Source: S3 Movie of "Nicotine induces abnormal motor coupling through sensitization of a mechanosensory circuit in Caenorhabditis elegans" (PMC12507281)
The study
The authors expose young adult hermaphrodite worms to nicotine (typically 1 mM for 3 h), move them to nicotine-free agar plates with a thin layer of OP50 bacteria, and study locomotion and the defecation motor program (DMP), a rhythmic series of body and enteric muscle contractions. They compare wild type with mutants, including acr-16, which lacks a nicotinic acetylcholine receptor subunit.

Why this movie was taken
It is the no-nicotine condition for the acr-16 mutant; a companion movie shows the mutant after nicotine. One panel shows one freely crawling worm, dark on a pale background, with no fluorescent marker. The label reads "acr-16 -nic". A drawn circle surrounds the worm, and an added "DMP" label with an arrow appears at times. "1X" is probably playback speed, but this is not stated. The movie covers three consecutive DMP cycles. No clock or scale bar is visible in the frames supplied; the frame interval for this file is not stated.

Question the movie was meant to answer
How does an acr-16 mutant without nicotine move before, during and after each DMP?

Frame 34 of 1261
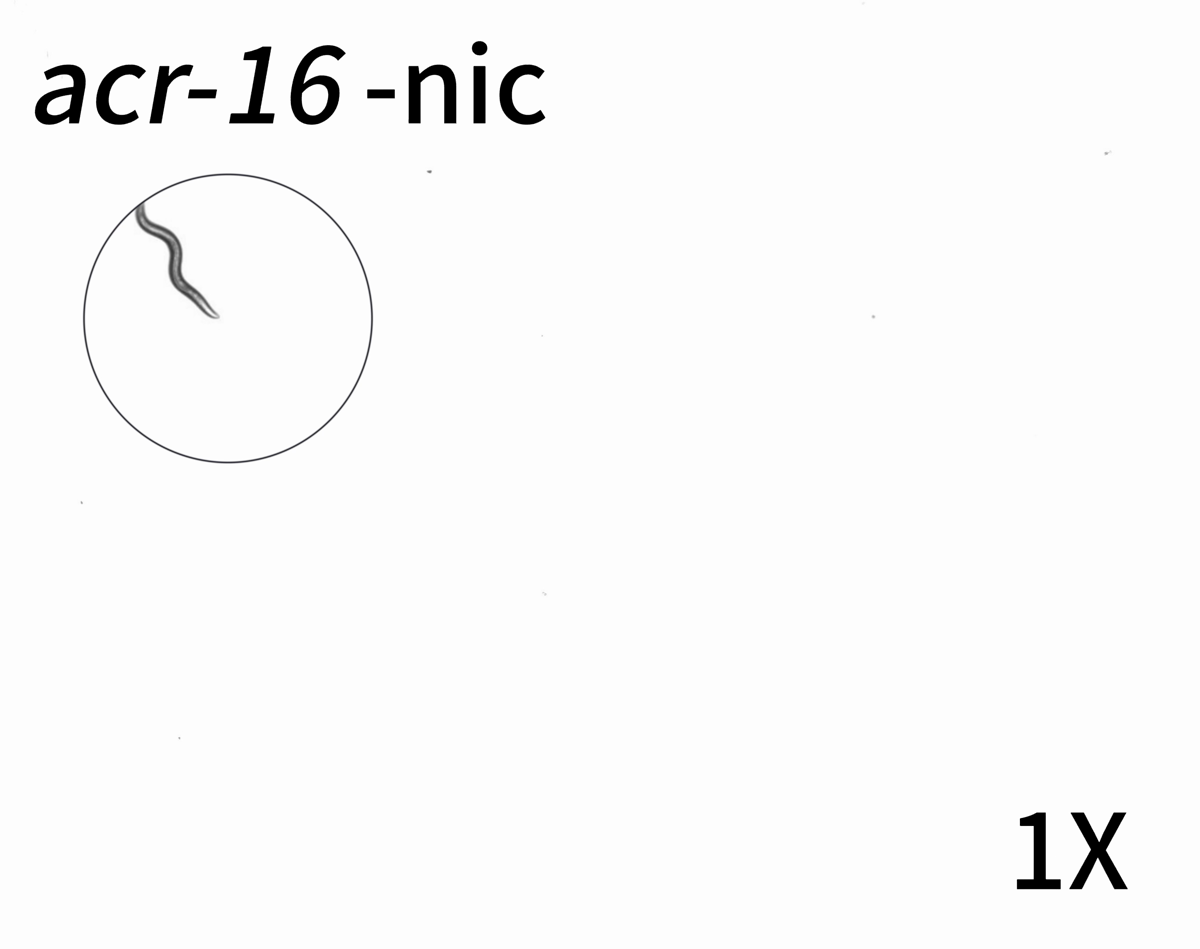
The worm crawls forward by passing bends along its body, as cholinergic motor neurons excite muscle on one side while GABAergic neurons relax the other. From other work, body-wall muscle carries two main acetylcholine receptors: a levamisole-sensitive, heteromeric type and a nicotine-sensitive type built from ACR-16, which carries most of the evoked current (PMC6083452). Even so, crawling here looks well coordinated without ACR-16, probably because the other receptor still drives the muscle.

A second rhythm comes from the gut. About every 45–60 s in well-fed wild type, an intestinal calcium wave starts the DMP. Protons released from the gut contract the posterior body muscles; then the neuropeptide NLP-40 activates AVL and DVB, whose GABA drives expulsion, with AVL also taking part in the anterior contraction (PMC9120479, PMC4657007). The two programs share body muscle, so each DMP can interrupt crawling. This movie gives the mutant's untreated baseline for judging whether nicotine changes that coupling through ACR-16.

The opening stretch, labelled 10X and probably fast-forwarded, carries the worm about 1.5 body lengths forward with the pale, tapered end leading. That end is therefore the head, where the pharynx lacks the dark granules of the intestine. At 1X the circle then shows the worm at roughly twice the size, so distances are best read in body lengths. It holds about one and a half smooth bends; the circle's edge cuts off the tail, so body length cannot be judged. No DMP is marked.

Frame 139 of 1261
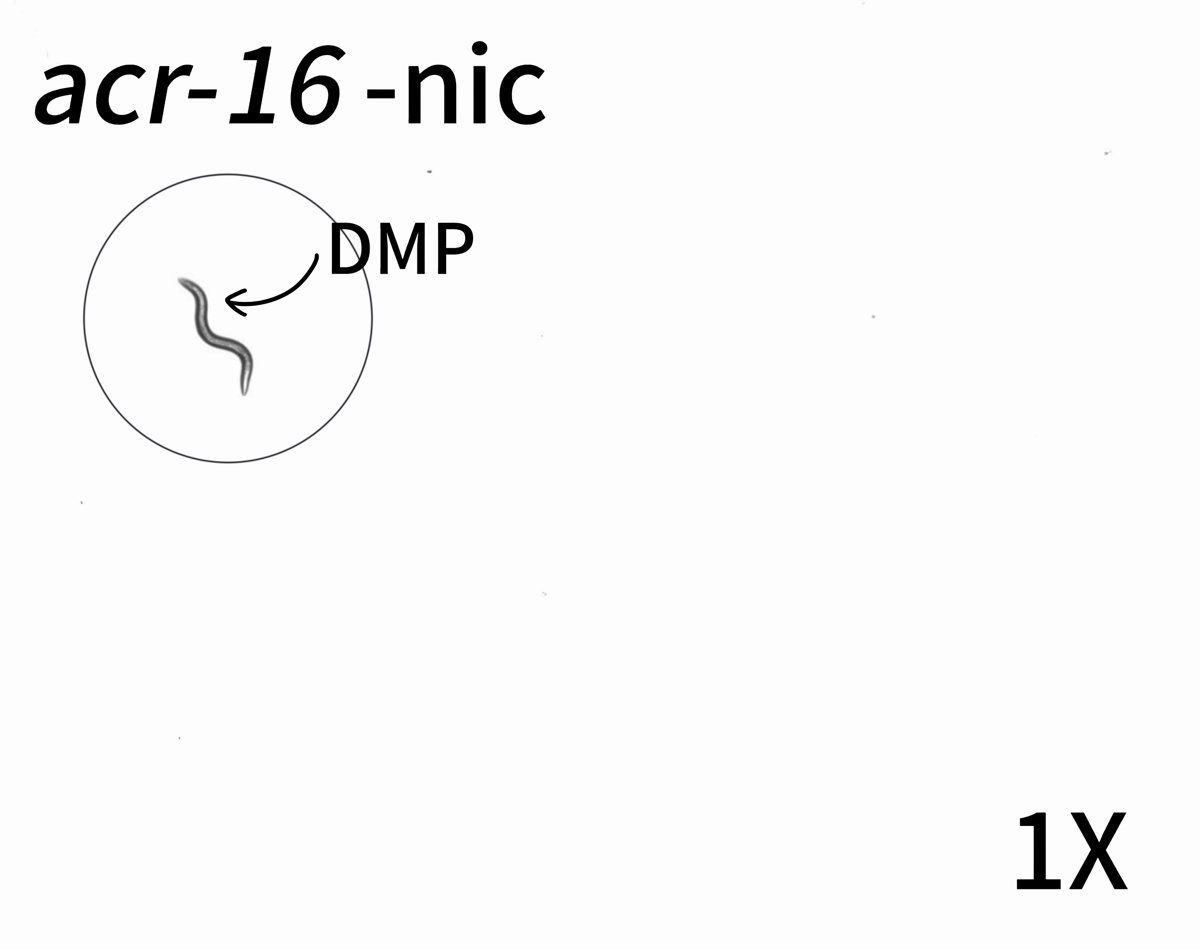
The gut clock has now triggered the first marked DMP, and it has done so in a worm still crawling forward at full pace. The body advanced by 0.58 body length with the pale, tapered head leading, and it did not stop or reverse on the way. Its mid-body was still moving as the mark appeared, so if the program is to interrupt crawling, the interruption has not yet begun.

The worm still holds alternating bends, and its tail remains long, pale and tapered, with no shortening. The posterior contraction, the first muscle step, is therefore not yet evident. Known DMP signalling could run without ACR-16: gut protons act on PBO-5/PBO-6 receptors in posterior muscle (PMC4657007), and expulsion relies largely on GABA acting through EXP-1 (PMC9120479).

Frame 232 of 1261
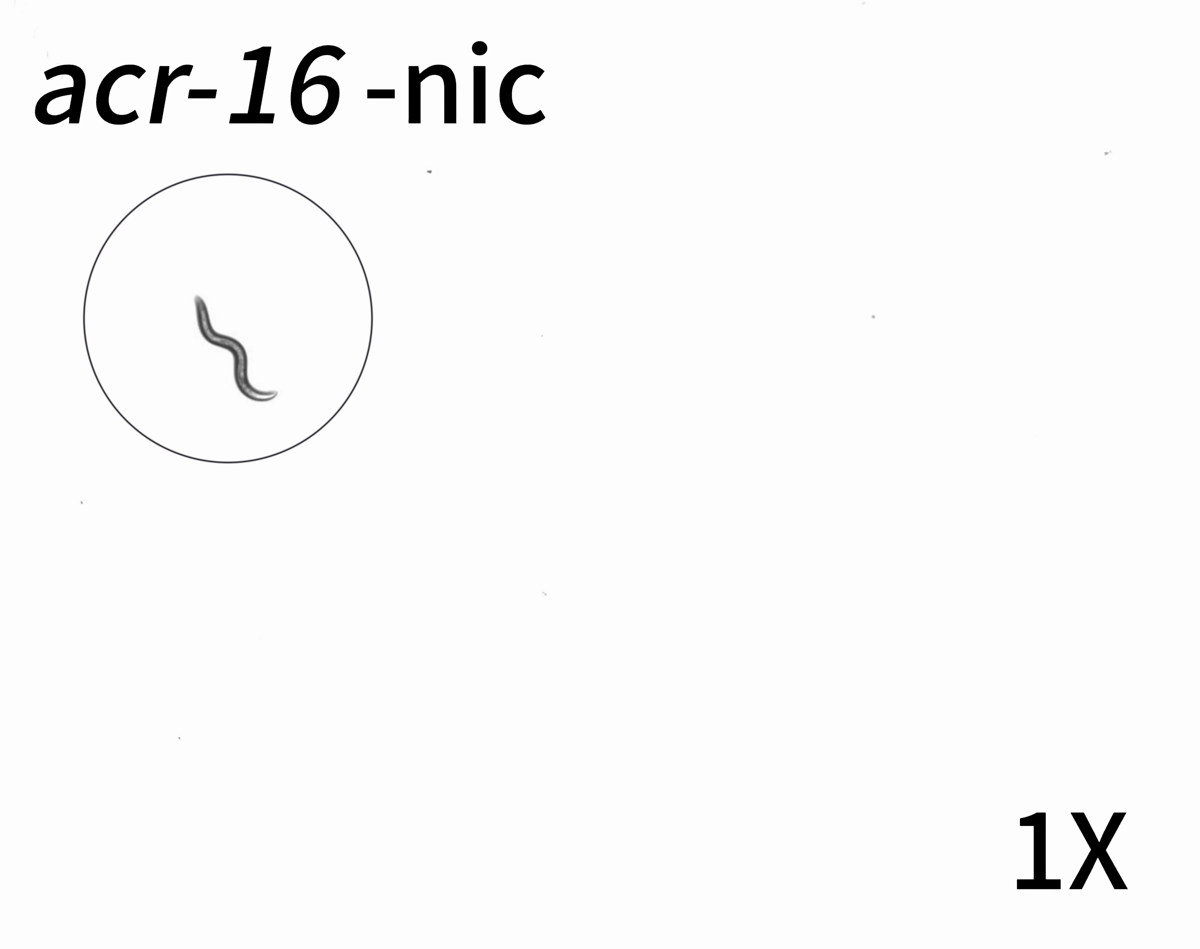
The first marked DMP interrupts the mutant's crawling: forward movement falls within about 20 frames of the mark, reaches a near standstill about two-thirds of the way through it, and then picks up again. The mid-body advances only a sixth of a body length, against nearly 0.6 over the similar number of frames before. It never backs up by a measurable amount, so this is a slowing and brief pause rather than a reversal with recovery. In other work, forward crawling is suppressed between the two body contractions and rises after expulsion (PMC4657007); here the coupling survives without ACR-16.

The tail contracts at the same time. Soon after the mark the slender, pale tail turns blunter and slightly wider, and the whole body shortens by about 6%, while its middle and front keep their width. This is probably the posterior body contraction, which gut protons would drive without ACR-16. The body has partly re-lengthened by the end. The head keeps swinging throughout, so the anterior muscles stay active while progress stops. No expelled material is visible and the anterior contraction is not resolved.

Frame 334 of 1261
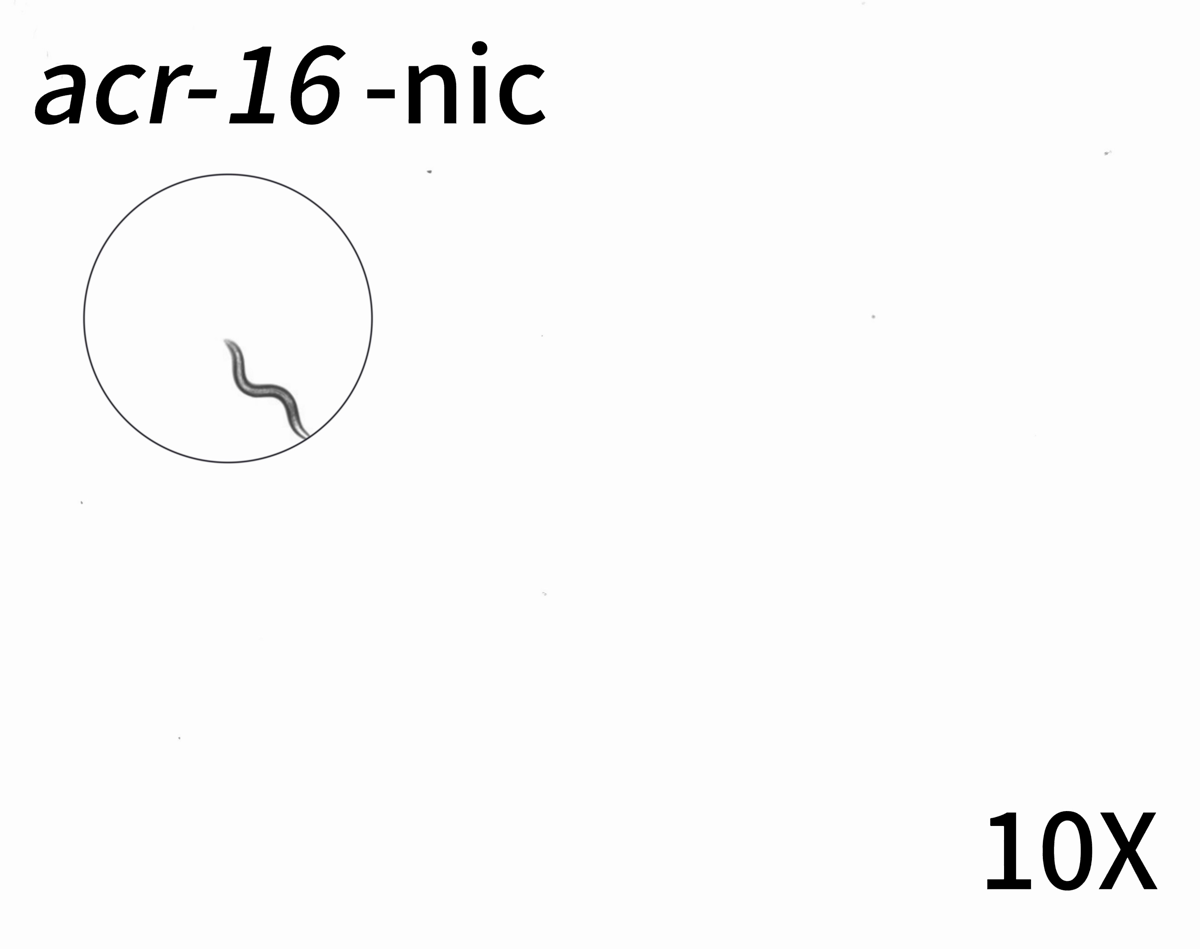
The worm is crawling forward after the first marked DMP, so its locomotor circuit has resumed propagating bends without ACR-16. Its tail has advanced about 0.36 body length, onto ground the mid-body occupied before. The sharp bend held at the head now sits at mid-body, while the head has curved back the other way. In forward crawling, each head bend is passed backward as stretch-sensitive motor neurons activate successive muscles, so this was an ordinary head swing rather than the start of a turn.

Nearly all of this interval plays at 1X, so the pace can be compared with before: it climbs steadily to about 0.4–0.45 body length per 100 frames, roughly three-quarters of the pre-DMP pace, then slows again briefly at the end. There is no reversal. The head meets the circle's edge and is slightly clipped there. The label changes to 10X only in the last frame, supporting its reading as playback speed, with the wait between DMPs fast-forwarded. No new DMP is marked.

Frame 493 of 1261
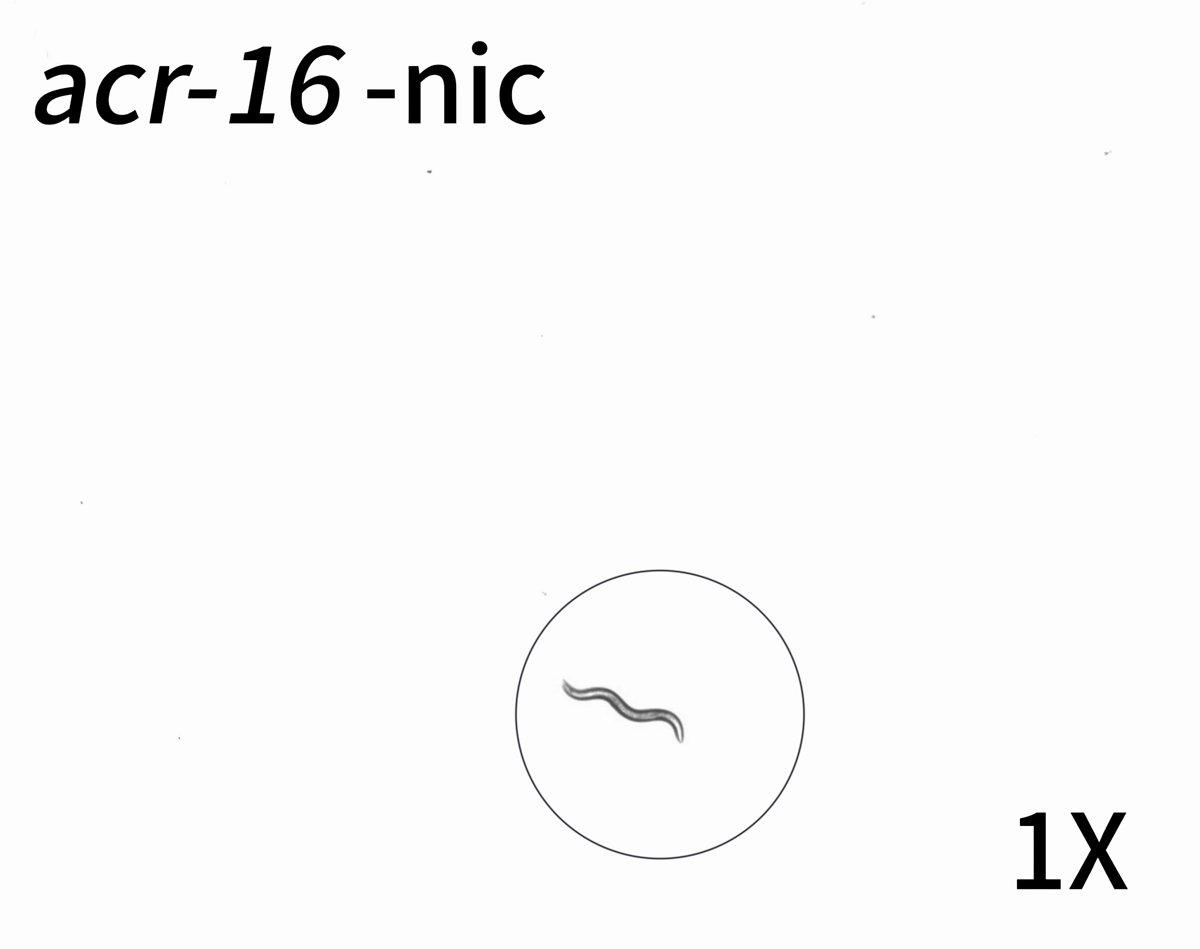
The mutant has kept crawling forward through the whole wait between DMPs, moving about 7.4 body lengths along a nearly straight path close to the direction it was already heading. The pale, tapered head leads throughout. It slows to about half its pace once, late in the stretch, but no stop or reversal is seen, though very brief ones could be missed. Sustained progress like this means its motor circuit and remaining muscle receptors can support long forward runs without ACR-16. This resembles roaming, the active foraging state seen on bacteria.

The body again holds smooth alternating bends, with the head curving to one side and no obvious shortening, so neither cramping nor paralysis is evident. The stretch is labelled 10X; taken literally, the worm averages about 0.5 body length per 100 real-time frames, close to its pace before the first DMP. The label therefore probably does give the true speed-up, and the mutant has fully recovered from the first interruption.

The label's return to 1X suggests that the second DMP is near, though none is marked. Known work places the gut clock's timing in the intestinal cells themselves, where the IP3 receptor ITR-1 releases stored calcium each cycle; that process is invisible here.

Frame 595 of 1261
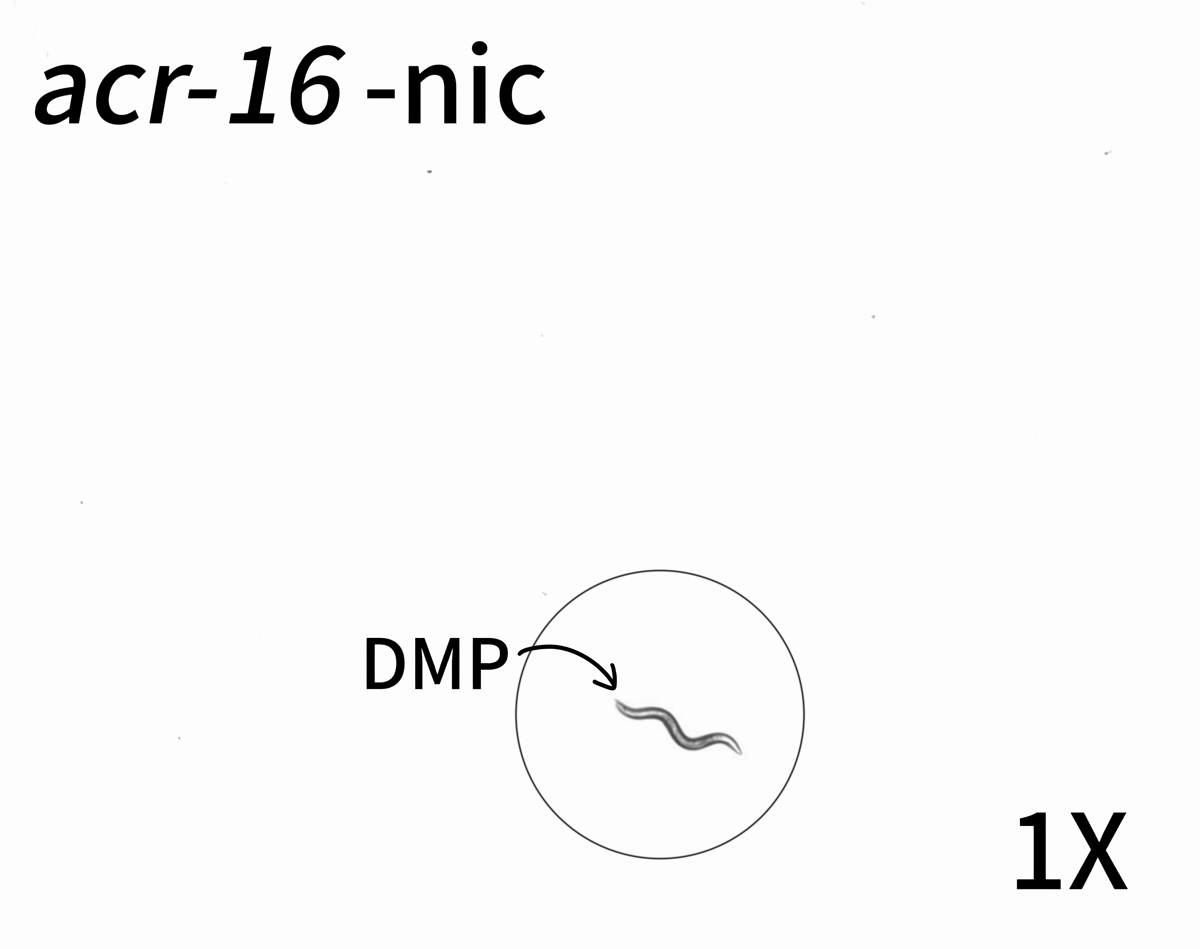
The gut clock has come round again: the second DMP is now marked, so the rhythm recurs in this mutant without ACR-16. Counting the fast-forwarded stretch at its labelled 10X, the two marks lie about 1,890 real-time frames apart, which would be roughly a minute if the file plays at 30 frames per second (a guess), near the normal cycle. The marker points to the tail, where posterior contraction and expulsion take place, but the tail is still slender and the body length unchanged, so no muscle step is evident yet.

The worm approached this DMP crawling forward, advancing about 0.4 body length without stopping or reversing, somewhat slower than before the first. The tail lies on the body's earlier track, and the bend just behind the head now sits at mid-body over almost the same patch of agar. The worm has therefore passed through its bends with little slip, as expected when waves travel backward along the body about as fast as it advances. A new, opposite bend has formed near the head.

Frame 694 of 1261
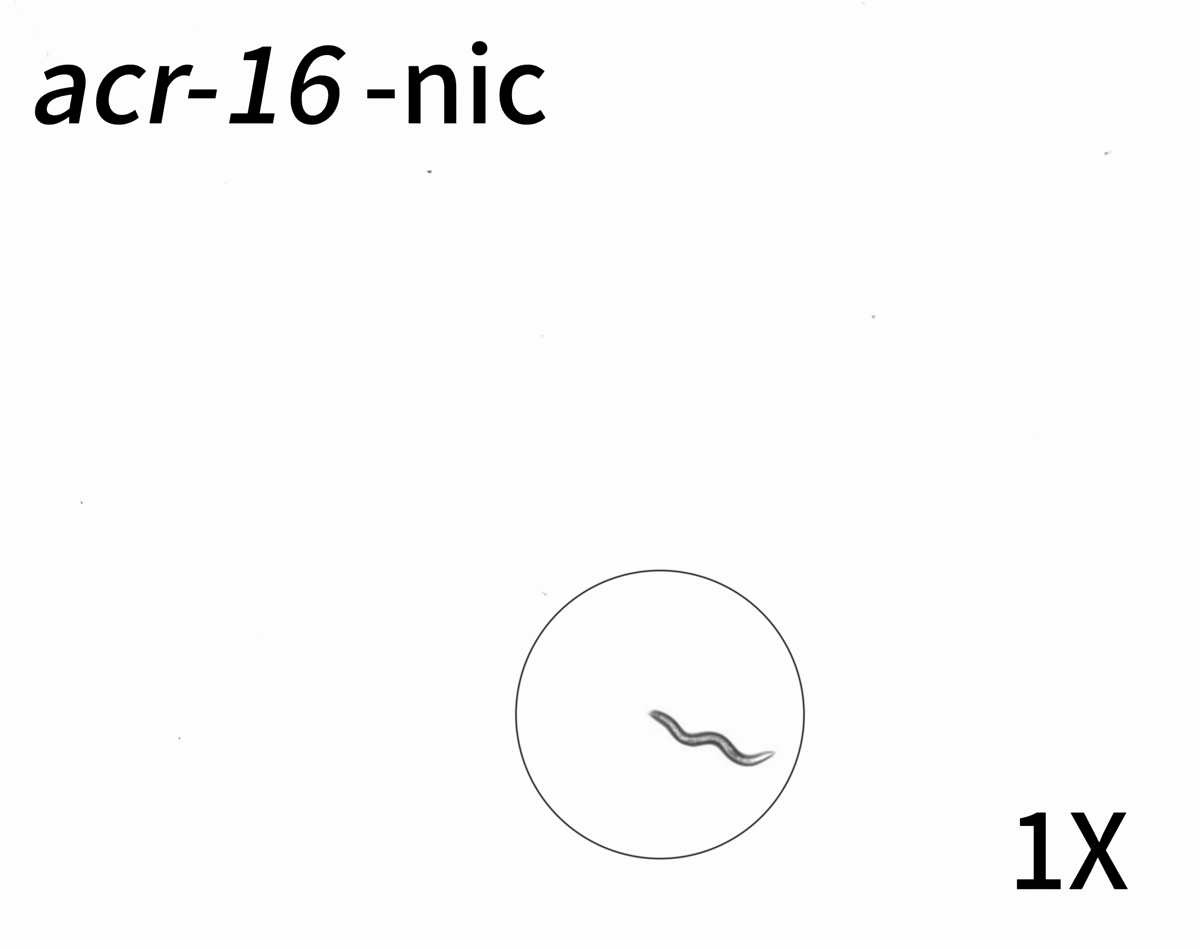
The second DMP again slows the mutant. It crawls on at full pace for about 20 frames after the mark, then drops to less than half and stays slow, covering about a quarter of a body length in all against 0.4 beforehand. It neither stops completely nor reverses here. The same slowing came with the first DMP, so the gut program and crawling remain coupled without ACR-16.

The tail contracts as the slowing begins. Its slender tip draws in and turns blunt, the tail region widens slightly while the middle of the body does not, and the worm stays about 4–5% shorter through the rest of the interval. This matches the first DMP and is probably the posterior body contraction. The mark has gone and no expelled material is visible.

Locomotor waves have continued: the mid-body bend now lies further back on the worm over almost the same agar, and the head has swung to the opposite side, adding a new bend in front. Surviving muscle receptors, probably the levamisole-sensitive type, can thus still support coordinated bending.

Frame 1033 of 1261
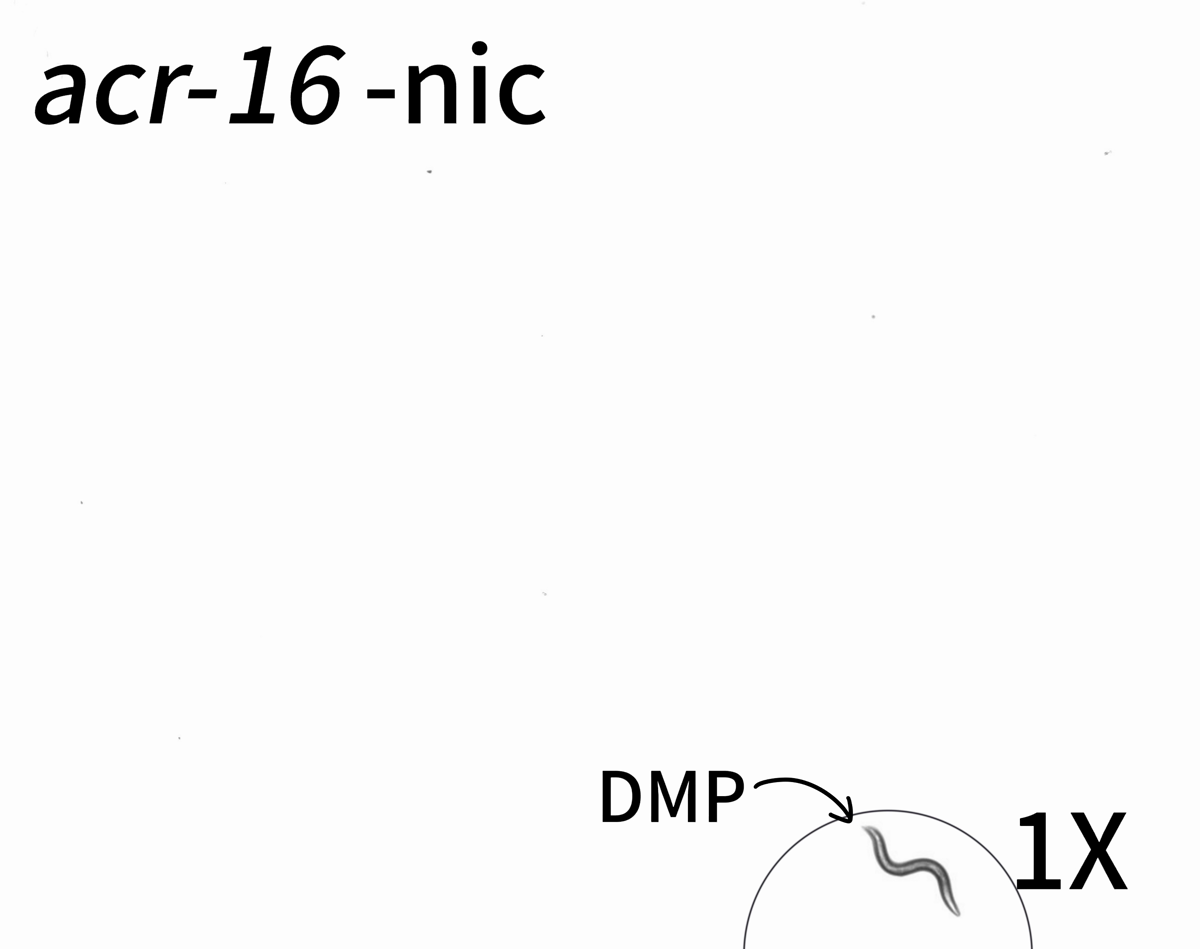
The gut clock has started a third marked DMP, so the enteric rhythm keeps recurring without ACR-16. At the labelled speeds this cycle lasted about 1,710 real-time frames against 1,890 before, so the two cycles agree within about 10%.

The second DMP left a longer pause than the first. After its mark went, the worm stood almost still for about 60 frames while its blunted tail stretched back to a slender point; the slight backward shift of the tail is mostly this re-lengthening, not a reversal. It then crept forward again.

In the fast-forwarded stretch it ran about 1.4 body lengths, slowed, and near the middle of the cycle backed up briefly, by roughly a tenth to a fifth of a body length. It then bent its head to a new side and ran another 2.2 body lengths on a heading turned by some 15°. This reversal falls well away from either mark, so it is probably an ordinary reorientation, the kind made by the backward-command circuit, rather than part of the DMP.

Between marks the worm gained about 4 body lengths, against 8.4 in the previous cycle, so its average progress roughly halved. That could be a shift from roaming toward dwelling, though it still ran forward for most of the time. It crawled forward and sped up into the third mark with its head, the end farther from the marker, leading. Its bends are about twice as deep as at the end of the second DMP but still alternate, and no shortening is evident yet.

